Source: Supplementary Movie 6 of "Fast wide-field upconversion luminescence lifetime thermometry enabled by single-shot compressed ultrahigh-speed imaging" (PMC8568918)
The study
The authors build an optical system (SPLIT) that records the luminescence decay of upconverting nanoparticles over a wide field in a single exposure, computes a lifetime at each point and converts it to temperature.

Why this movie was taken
It applies the method to a moving biological sample. A single layer of onion epidermis is labelled with core/shell NaGdF4:Er,Yb/NaGdF4 nanoparticles (5.6 nm shell), excited by 50 µs pulses at 980 nm. A translation stage moves the sample across the field at 1.18 mm per second. There is one panel. Hue codes luminescence lifetime (colour bar 470 to 490 µs, purple to yellow); brightness codes normalized intensity. Lifetime of these particles shortens as temperature rises. Which emission band is shown is not stated in the main text. There are 60 maps at 20 per second; the printed clock runs from 0.05 s to 3.00 s. Scale bar 100 µm.

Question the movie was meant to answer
What lifetime, and hence temperature, is measured across the labelled tissue while it moves, and how does it compare between places, brightness levels and times?

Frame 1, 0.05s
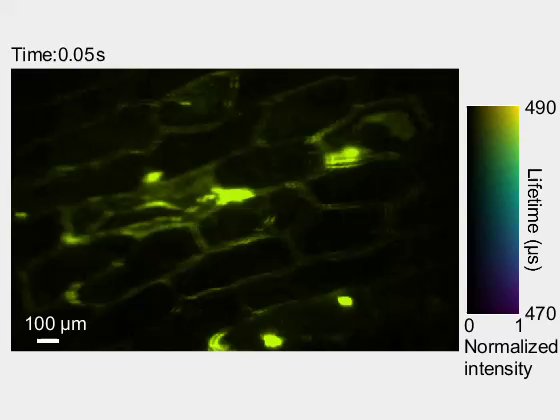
The tissue is a single sheet of onion epidermis, whose elongated cells, a few hundred micrometres long, interlock along shared cellulose-pectin walls. In mature onion cells, a large vacuole presses the cytoplasm into a thin layer against the wall. The added nanoparticles act as the thermometer: ytterbium absorbs 980 nm light and passes the energy to erbium, which emits at higher energy. Heat speeds non-radiative loss, shortening the decay, while the undoped shell limits quenching by the surroundings.

At this moment the particles outline the cell borders and leave most interiors dark. They probably sit on or in the walls, although wall and adjacent cytoplasm cannot be separated here. Intense patches at some cell ends and along borders probably mark particle clusters, and a few cells carry a faint diffuse signal that could be particles on the surface or inside. Brightness therefore reports mainly how many particles are present.

Lifetime looks nearly the same in dim borders and bright clusters, in the upper 480s of microseconds, so no warmer cell or hot cluster stands out. That fits a tissue equilibrated with its surroundings. The coming frames test whether this reading holds as the stage, rather than the cells, moves the sheet.

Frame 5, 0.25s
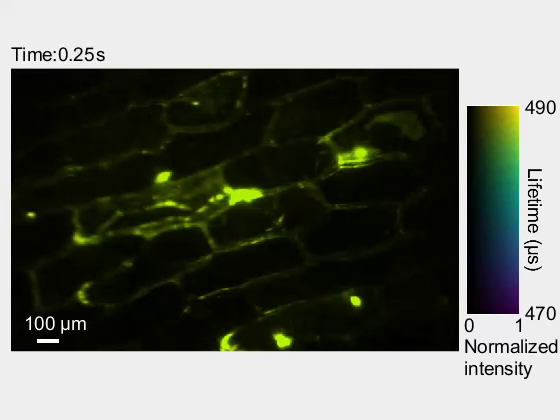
The epidermis is carried along as one intact sheet, with no sign of a cellular response. Cell borders, end walls and bright clusters all shift together by about 45 µm on the scale bar, nearly half of it in the first 50 ms, and keep their spacing. A peel lying flat on a moving support would do this whatever the state of its walls. The average is about 0.22 mm/s, well below the stated stage speed, and these frames don't explain the gap. Cytoplasmic streaming in plant cells, typically micrometres per second, would be too small to see here.

Several end walls are now clearer, and the wall beside the large central cluster resolves into separate beads. The first map was smeared along the direction of travel, like two images about 20 µm apart, so this is reduced blur rather than particles gathering. It supports patchy deposits along cell borders.

Lifetime stays in the upper 480s of microseconds in faint walls and dense clusters alike, so no heating or cooling is detectable. In watery tissue, heat spreads across 100 µm in tens of milliseconds, so brief differences between neighbouring cells would even out quickly.

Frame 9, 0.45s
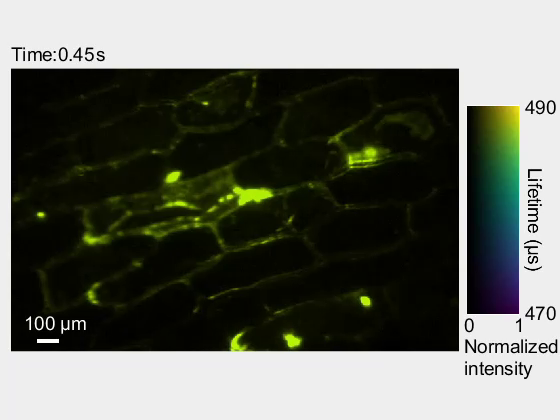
The epidermis again shows no response of its own. Beads, end walls and large clusters advance together by about 44 µm at a fairly even pace, near 0.22 mm/s, without any visible stretching or shearing of cells against their neighbours. A flat peel moved by its support would travel this way even if no load passed between cells. The beads keep their order and spacing beside the central cluster, as wall-bound deposits would. That can't exclude particles in cytoplasm, because streaming would carry them only about a micrometre in 0.2 s.

Walls on the trailing side have become easier to trace, while the diffuse patch in a cell near the leading side has faded slightly. The likeliest cause is uneven 980 nm excitation, since upconversion responds more than proportionally to light intensity; focus could also contribute. Particle gain or loss is unlikely this quickly.

Lifetime remains in the upper 480s of microseconds despite these local brightness changes. Water absorbs some 980 nm light, but no excitation-driven warming is detectable here.

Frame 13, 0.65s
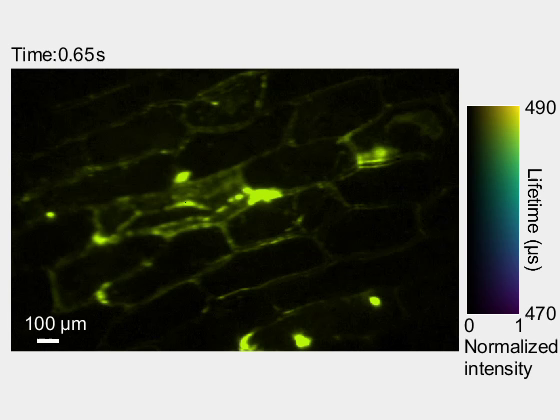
The epidermis still shows no response of its own: walls, beads and clusters move about 45 µm more as one sheet. Borders toward the leading side dim further while several trailing borders grow clearer. Because these changes depend on where a cell lies in the field, they strengthen the case for uneven excitation over particle loss or uptake.

One cell beside the central cluster keeps its mottled, diffuse signal, which stops sharply at the end wall while the neighbouring interior stays dark. With a 5.6 nm shell, each particle must exceed 11 nm across, larger than the pores usually estimated for plant walls (roughly 4 to 10 nm) or normal plasmodesmata. Particles therefore probably coat wall surfaces more than they penetrate them. This cell may have been torn open during peeling, or be coated on its face; the map can't distinguish these.

Lifetime stays in the upper 480s of microseconds in walls, clusters and this cell, so none is detectably warmer.

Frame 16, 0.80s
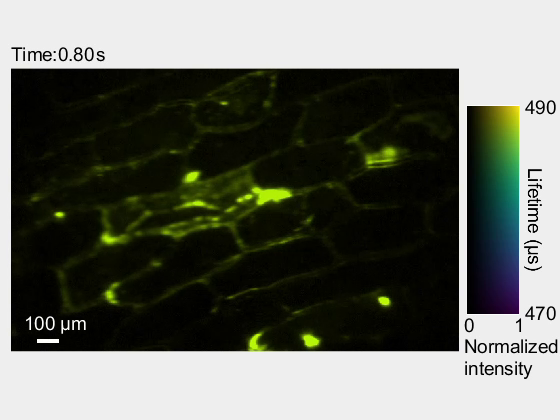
The epidermis still shows no active response while the stage carries the sheet about 41 µm in uneven steps, the middle one about half the length of the others. That averages nearly 0.28 mm/s, above the opening pace but still well short of the stated speed. The cells keep their outlines through the unevenness.

The cells' rounded ends offer a clue to the labelling. Two deposits keep a crescent shape that follows the curve of a cell end, and others stay at wall junctions. Grooves between neighbouring cells probably trapped the particle suspension, without active uptake being needed. Specks inside the outlined upper cell also hold their places, but 0.15 s is too short to rule out streaming.

The diffuse patch in the leading cell fades further without a visible lifetime shift, remaining in the upper 480s of microseconds like the walls and clusters. Warming would shorten the decay, so the fading fits weaker excitation better than local heating.

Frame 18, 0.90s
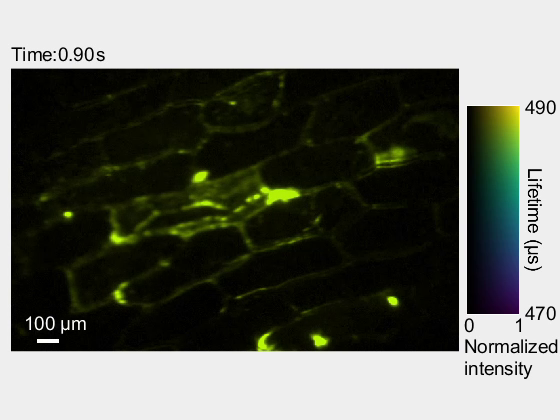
The epidermis still shows no active response, but the sheet now travels faster: the same beads and crescents advance about 38 µm in 0.1 s, or nearly 0.4 mm/s. The pace is therefore not constant. The stage may still have been accelerating, which would help explain the shortfall from the stated speed. Cell outlines keep their shape as the pace rises, so no strain is visible in the walls.

Beside the leading cluster, the label forms two parallel lines roughly 25 µm apart. The walls between onion cells are usually only a few micrometres thick, so these lines are unlikely to be the two faces of one wall. They more probably mark the edges of a narrow cell or a fold, where suspension collected.

Lifetime stays in the upper 480s of microseconds in walls, clusters and this paired border. Faster travel therefore causes no detectable shift, consistent with a steady temperature.

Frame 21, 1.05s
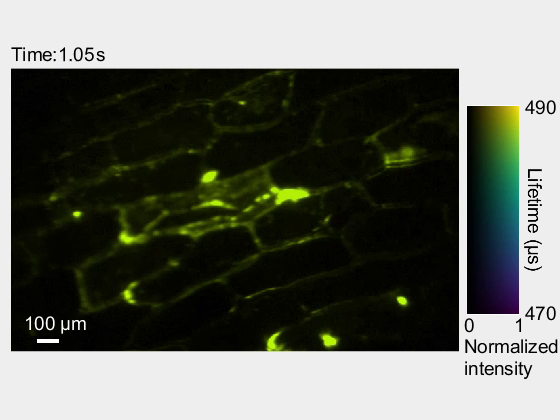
The epidermis still shows no active response. Its cells ride along as one sheet, moving about 42 µm in three nearly equal steps, or roughly 0.28 mm/s. The faster travel around 0.90 s was thus a brief surge rather than the start of a steady acceleration, and the gap from the stated speed remains unexplained.

In the mottled cell beside the central cluster, the diffuse patches keep their position relative to the end wall and bead row. That favours particles stuck to its face or to settled contents over ones drifting freely in fluid, though slow streaming would still escape notice.

Lifetime stays in the upper 480s of microseconds in walls, clusters and this cell. Uniformity is expected even if the cells are alive: onion scale tissue respires slowly, and a single cell's metabolic heat should warm it by far less than a thousandth of a degree. The flat map therefore indicates thermal equilibrium, but cannot reveal metabolic activity.

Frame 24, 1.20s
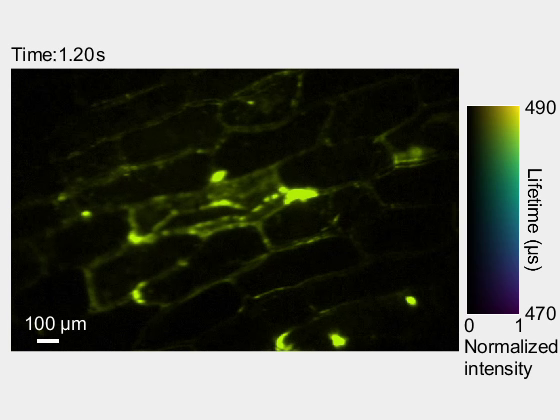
The epidermis still shows no active response. Its cells ride about 39 µm further (roughly 0.26 mm/s), the first step somewhat longer than the next two, so the surge near 0.90 s has not returned. The bead row, crescent deposits and end walls keep their spacing, and no cell visibly deforms.

The paired border beside the leading cluster and its rounded diffuse patch dim together, although one is a line and the other a broad deposit. Shared dimming near the leading edge again points to weaker excitation rather than particles leaving a compartment.

Lifetime stays at 487.6 to 488 µs across walls, clusters and mottled cell, and any one bright deposit has held its value within about 0.1 µs. In the study's own temperature series (Supplementary Movie 3) these particles' decay shortens by about 2 µs per degree, so a shared warming of even a few tenths of a degree should show. The dark vacuoles give little direct reading, but rapid heat exchange should keep their sap close to the temperature of nearby labelled walls.

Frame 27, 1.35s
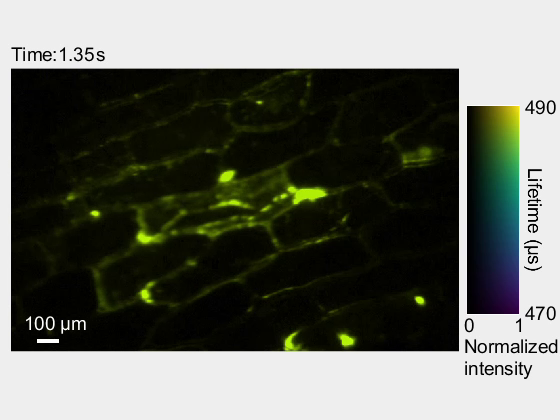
The epidermis still shows no active response; its cells ride about 39 µm further, near 0.26 mm/s, and the bead row, crescents and end walls keep their arrangement. Since the first map the sheet has travelled roughly a third of a millimetre, about one cell length. The same wall deposits have therefore been read at successive places in the field, and their lifetime has stayed in the upper 480s of microseconds. That argues against a large position-dependent bias hiding real temperature differences between cells.

Tightly packed clusters and thinly coated walls still match in lifetime to within a few tenths of a microsecond. Crowded particles could in principle exchange energy and alter their decay, but the inert 5.6 nm shell keeps neighbouring erbium-ytterbium cores more than 11 nm apart, which probably suppresses this. The match therefore fits thermal equilibrium between deposits and wall.

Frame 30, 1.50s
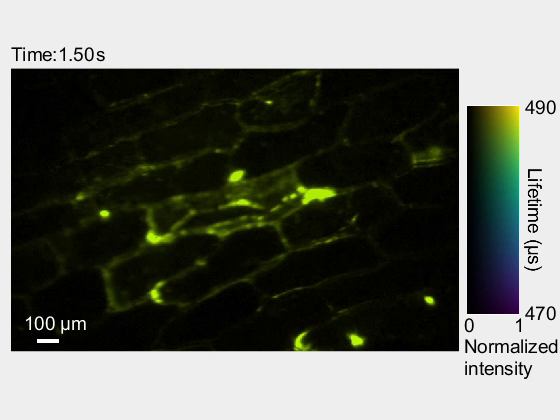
The epidermis still shows no active response; its cells ride about 43 µm further in even steps, near 0.28 mm/s, with the bead row, crescents and wall junctions keeping their arrangement. The compact deposit above the mottled cell is about 80 µm long and nearly 50 µm wide. Onion nuclei are typically only about 15 to 25 µm across, so even allowing for glare this is probably a clump of particles on the sheet, not a labelled nucleus.

Lifetime stays in the upper 480s of microseconds in this clump, the thin walls and the mottled cell. If each map uses one 50 µs pulse, the tissue is illuminated for only about 0.1% of the time, leaving nearly 50 ms between pulses for water and walls to carry heat away. That could explain why halfway through the movie no progressive warming appears, even where absorbing particles are densest: the central cluster has stayed near 487.6 µs, within about 0.1 µs, which at roughly 2 µs per degree leaves room for no more than about a tenth of a degree.

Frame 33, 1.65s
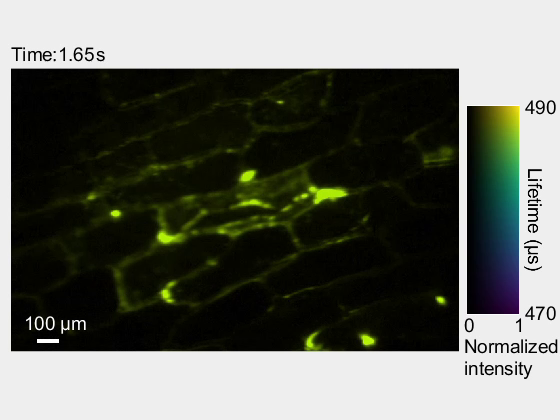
The epidermis still shows no active response. Its cells ride about 50 µm further, near 0.33 mm/s, with cell ends, bead row and deposits keeping their arrangement. Each step is longer than the last, so the stage is gaining speed modestly.

Near the trailing end of the mottled cell, a short oblique line joins the outlined borders and keeps its angle. In living onion cells, cytoplasmic strands can cross the vacuole, but they are usually only a few micrometres thick and remodel as they stream. This line looks nearly 30 µm wide, including blur, so it is more probably a slanting wall or fold that trapped particles, although 0.15 s is too short to test remodelling.

Lifetime stays in the upper 480s of microseconds along this line, its neighbouring walls and the clusters, giving no sign of local warming.

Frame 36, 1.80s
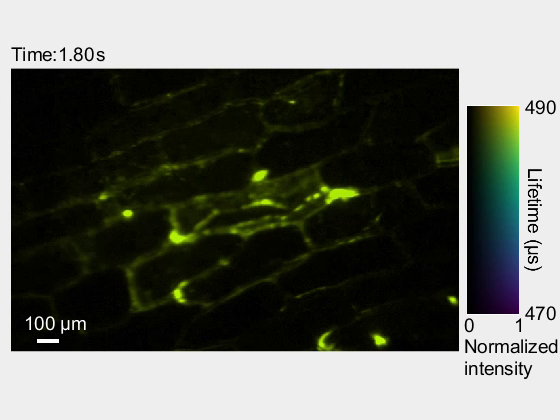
The epidermis still shows no active response, and its cells ride about 54 µm further as one sheet. That is near 0.36 mm/s, the second rise in a row, so the stage has been gaining speed, though it remains far below the stated value.

The crescent below the mottled cell raises an alternative to trapped suspension. In a plasmolysed cell, the protoplast pulls back from the end wall and leaves a curved gap where particles might gather, if the wall were torn. Here thin labelled borders run on from both crescent tips as the cell's outline, which fits a thick deposit on the rounded end wall better. Without a membrane marker, plasmolysis can't be excluded.

Lifetime stays in the upper 480s of microseconds in the crescents, bead row and thin borders, so the faster ride brings no detectable change in temperature.

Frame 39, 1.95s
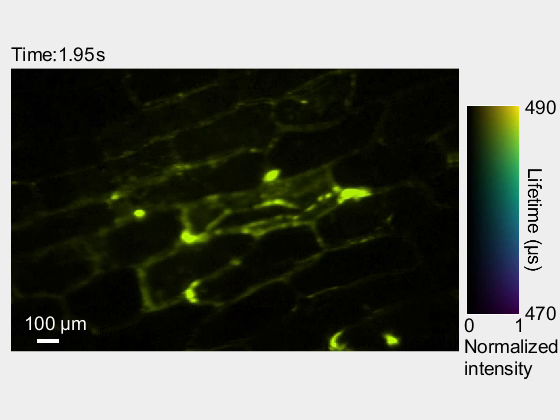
The epidermis still shows no active response, but its ride is clearly uneven: the beads and crescents barely move, jump about 36 µm in the next 50 ms, then advance about 14 µm. The total is near 53 µm, or 0.35 mm/s, so the pace hasn't risen a third time. The jump makes up for the stall almost exactly, so one map was probably recorded early or the stage stuck for a moment; the tissue itself gives no sign of a jolt.

The cells take the jump together, with no visible lag between neighbours. End walls meet the long walls in staggered three-way junctions, as in brickwork, and the junctions beneath the bead row keep their angles. In plants generally, new division walls tend to avoid four-way corners, and this interlocking probably helps the sheet share load.

The paired border dims further as it leaves the field, again fitting weaker excitation. Lifetime remains in the upper 480s of microseconds in junctions, long walls and clusters, so neither uneven motion nor brightness brings a detectable temperature shift.

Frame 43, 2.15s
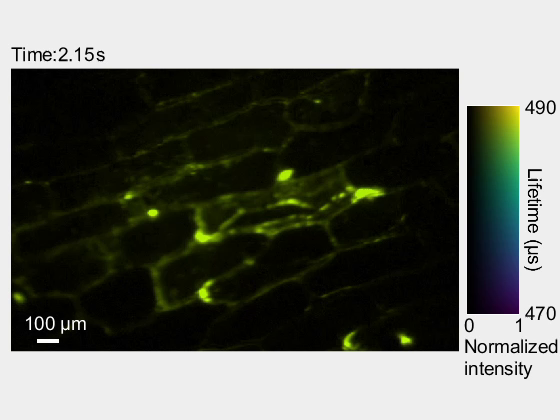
The epidermis still shows no active response: it rides about 60 µm further as one sheet, near 0.3 mm/s, after a short first step. The cells help test the speed gap. By the scale bar, several are about 200 µm wide, already broad for onion. If the bar were wrong enough to give 1.18 mm/s, they would be about 0.8 mm wide, which is implausible. The mismatch therefore more likely lies in the clock or quoted speed.

Fresh tissue has been entering at the trailing edge throughout the ride; the latest arrival is a bright wall-side deposit that crosses the edge during this interval. Its lifetime is 487.7 µs, within 0.1 µs of the central cluster, which has been in view since the start. If excitation is largely confined to the field, this newcomer acts as a nearly unexposed control. The match then argues against heat building up in long-illuminated tissue by more than about a tenth of a degree.

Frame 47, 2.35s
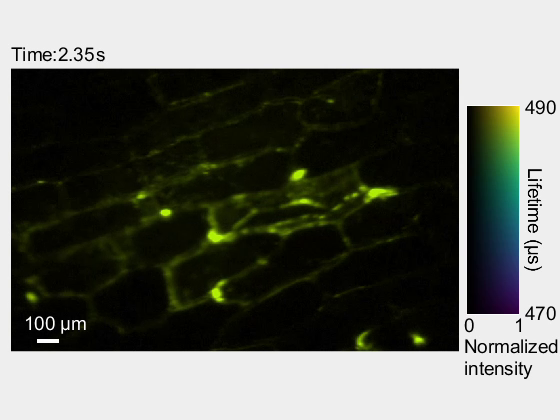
The epidermis still shows no active response; it carries the label about 58 µm further in even steps, near 0.29 mm/s, and neighbours keep their contacts. On the trailing side, the rounded end of a long cell comes into view above a short polygonal cell now seen almost whole. By the scale bar, this cell is roughly 390 by 300 µm, almost 0.09 mm² in area, several times the mean of about 0.018 to 0.027 mm² reported for mature onion scale layers (PMC11989001). If the bar overstates size, the true speed is lower still, so the cells don't help close the speed gap.

Beneath the mottled cell, the curved deposit and beaded borders enclose a narrow, dark, lens-shaped space. This could be a squeezed or collapsed cell whose margins trapped suspension, but a fold would look similar.

The mottled cell's diffuse signal dims slightly as it nears the leading side, again fitting weaker excitation. Lifetime stays in the upper 480s of microseconds there, in the clusters and in the newly arrived walls, so no local warming is detectable.

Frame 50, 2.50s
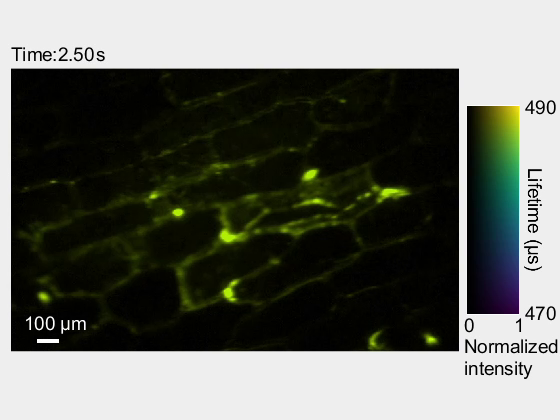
The epidermis still shows no active response; it rides about 56 µm further as one sheet, near 0.37 mm/s, with the first step longer than the next two. Cell ends, bead row and crescents keep their arrangement.

The bead row has now been followed for more than 2 s. Streaming at several micrometres per second would by now have carried free cytoplasmic particles roughly 10 µm, yet the beads stay within about 3 µm of their place relative to neighbouring walls. That favours particles held at walls or surfaces more strongly than the short intervals could, though slower streaming (1 to 3 µm per second is typical in tobacco leaf cells, PMC4591342) or dead, stationary cytoplasm remains possible. The oblique line below the mottled cell has been in view since the start and still joins the same borders at the same angle. A streaming strand would probably have remodelled by now, so a wall or fold is more likely.

Lifetime stays in the upper 480s of microseconds in walls, beads and clusters. If the particles are indeed surface-bound, this uniform reading is wall temperature; the cytoplasm's is inferred from rapid heat exchange.

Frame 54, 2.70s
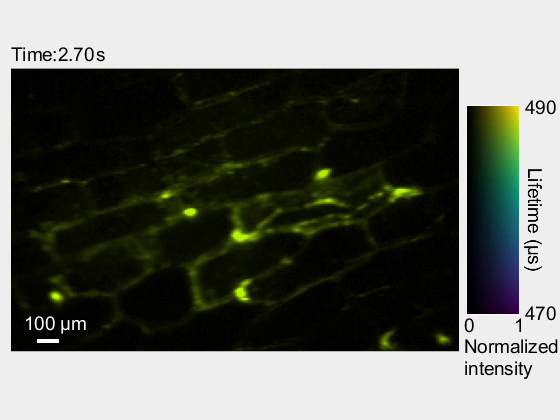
The epidermis still shows no active response. It rides about 54 µm further, near 0.27 mm/s, but stops for one 50 ms step before moving on; this time no later jump makes up for the stop, and one map shown twice would look much the same. No cell visibly overshoots or crowds its neighbour, as expected if the peel is held flat on a slide that carries every cell directly. Joint motion alone therefore says little about wall strength or turgor.

Walls and beads keep the same width whether the tissue moves or not. That is expected: during a half-millisecond decay the sheet travels well under a micrometre, so most of their apparent width comes from the deposits and optical blur.

Lifetime stays in the upper 480s of microseconds in walls, crescents and clusters alike, even as the bead row dims toward the leading side. The tissue's temperature reading thus shows no visible dependence on motion or brightness.

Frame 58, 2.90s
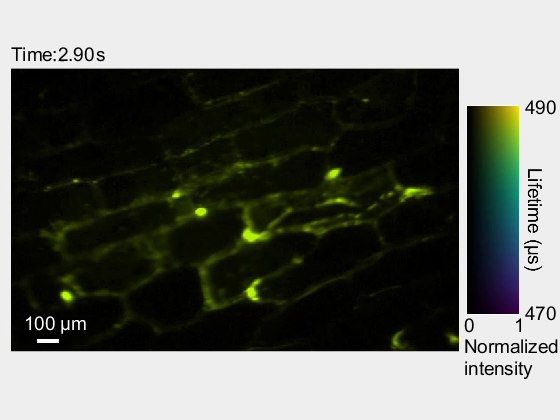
The epidermis still shows no active response and rides about 47 µm further as one sheet. At roughly 0.23 mm/s, it is back near its opening pace, so the gain in speed seen up to 1.80 s has not lasted.

In the angular cell whose trailing end wall is strongly labelled, a faint patch just inside that wall keeps its distance from it. It is roughly 40 µm across with blur, about twice nuclear size, but these particles have no known affinity for the nucleus. A thin deposit on the cell's face is more probable, though this dim signal can't settle its depth.

Lifetime stays in the upper 480s of microseconds in walls, beads and clusters, including deposits followed almost from the start. The sheet therefore shows no detectable warming or local temperature difference during its ride. Without the calibration curve, this map shows uniformity rather than an absolute temperature, and gives no evidence that the cells are alive.

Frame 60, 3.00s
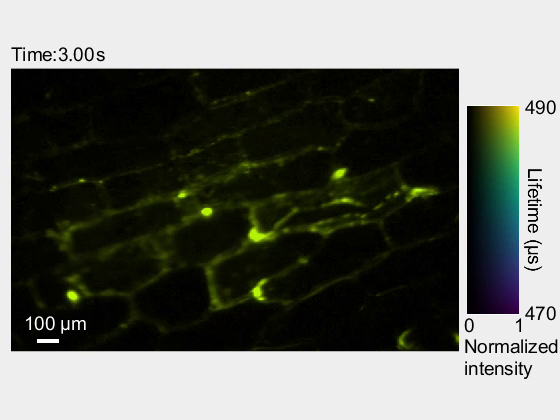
The epidermis ends the movie without an active response; its cells ride about 27 µm further in two steps, the first clearly longer than the second, near 0.27 mm/s. In all, the sheet has moved roughly 0.83 mm in 2.95 s, about a quarter of the distance the stated speed predicts. The faint patch in the angular cell keeps its distance from the end wall, as an attached deposit would, though 0.1 s can't exclude slow streaming.

Lifetime remains at about 487.6 to 488 µs in thin walls, beads and dense clusters. At roughly 2 µs per degree, the labelled tissue therefore appears thermally uniform within a few tenths of a degree, across places, brightness levels and the whole ride. This is expected of onion: strongly heat-producing tissues such as arum spadices combine intense respiration with bulk that retains heat, whereas a single cell layer quickly loses its small metabolic output to its surroundings. Uniform lifetime thus probably reflects passive equilibrium, and says little about whether the cells are alive.

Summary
The onion epidermis is a passive sheet of interlocking cells, and the added nanoparticles report its temperature: ytterbium absorbs 980 nm light, erbium emits, and warming shortens the decay. From 0.05 s the particles mark cell borders, rounded ends and clumps, leaving most interiors dark; a few cells carry diffuse signal. Size and dark interiors suggest mainly wall or surface deposits, though thin cytoplasm beside the wall can't be excluded.

By 3.00 s the sheet has ridden about 0.83 mm, averaging 0.28 mm/s by bar and clock: near 0.21 mm/s in the first half second, about 0.34 mm/s from 1.5 to 2.5 s, then 0.23 mm/s, with single uneven steps near 1.90 and 2.65 s. This is a quarter of the stated speed, for reasons unknown. Cells and deposits keep their arrangement, beads holding their place within about 3 µm over 2 s. Tissue brightens after entering at the trailing side and dims toward the leading side, probably because excitation is uneven. Fresh tissue enters throughout. Lifetime stays near 487.7 µs, consistent with passive thermal equilibrium.

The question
The movie answers this partly. Lifetime is close to 487.7 µs everywhere. Bright deposits hold their value within about 0.1 µs as they cross the field, and newly arrived tissue matches long-viewed tissue (2.35 and 3.00 s), so neither motion nor repeated excitation causes detectable warming. Dense clumps read near 487.6 µs and the faintest walls up to a few tenths of a microsecond longer. The same wall or bead reads longer when dim and shorter when bright, so this small difference follows brightness and probably comes from reading dim signal, not from heat.

In the study's temperature series (Supplementary Movie 3) the decay shortens by about 2 µs per degree. The labelled tissue is therefore uniform within a few tenths of a degree, and steady within about a tenth where bright. Absolute temperature can't be read without the calibration curve, and dark vacuoles give almost no reading. No known temperature change was applied, so the movie shows uniformity, not sensitivity to warming inside tissue.

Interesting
First, the mottled cell beside the central cluster holds diffuse label that stops at its end wall. Peeling may have torn it open and let particles in, or its face may be coated. Confidence in the boundary is high, in entry low. Confocal sections with a viability dye and a membrane stain would decide.

Second, the leading cell at 0.05 s contains a rounded patch separated from its outline by a dark gap. This could be a shrunken, leaky protoplast, or simply a surface deposit; I have low confidence in either. Plasmolysing the tissue deliberately and staining membranes, before and after labelling, would test this.

Third, particles gather as beads and crescents at borders and cell ends. Grooves probably trap drying suspension, but wall pectins might bind particles instead; silver particles formed in onion epidermis also gather in walls and the space between cells, with pectin one suggested binder (PMC4979762). Confidence in the pattern is high, in the cause moderate. Changing particle coating, removing pectin, and comparing rinsed with dried peels would separate these.

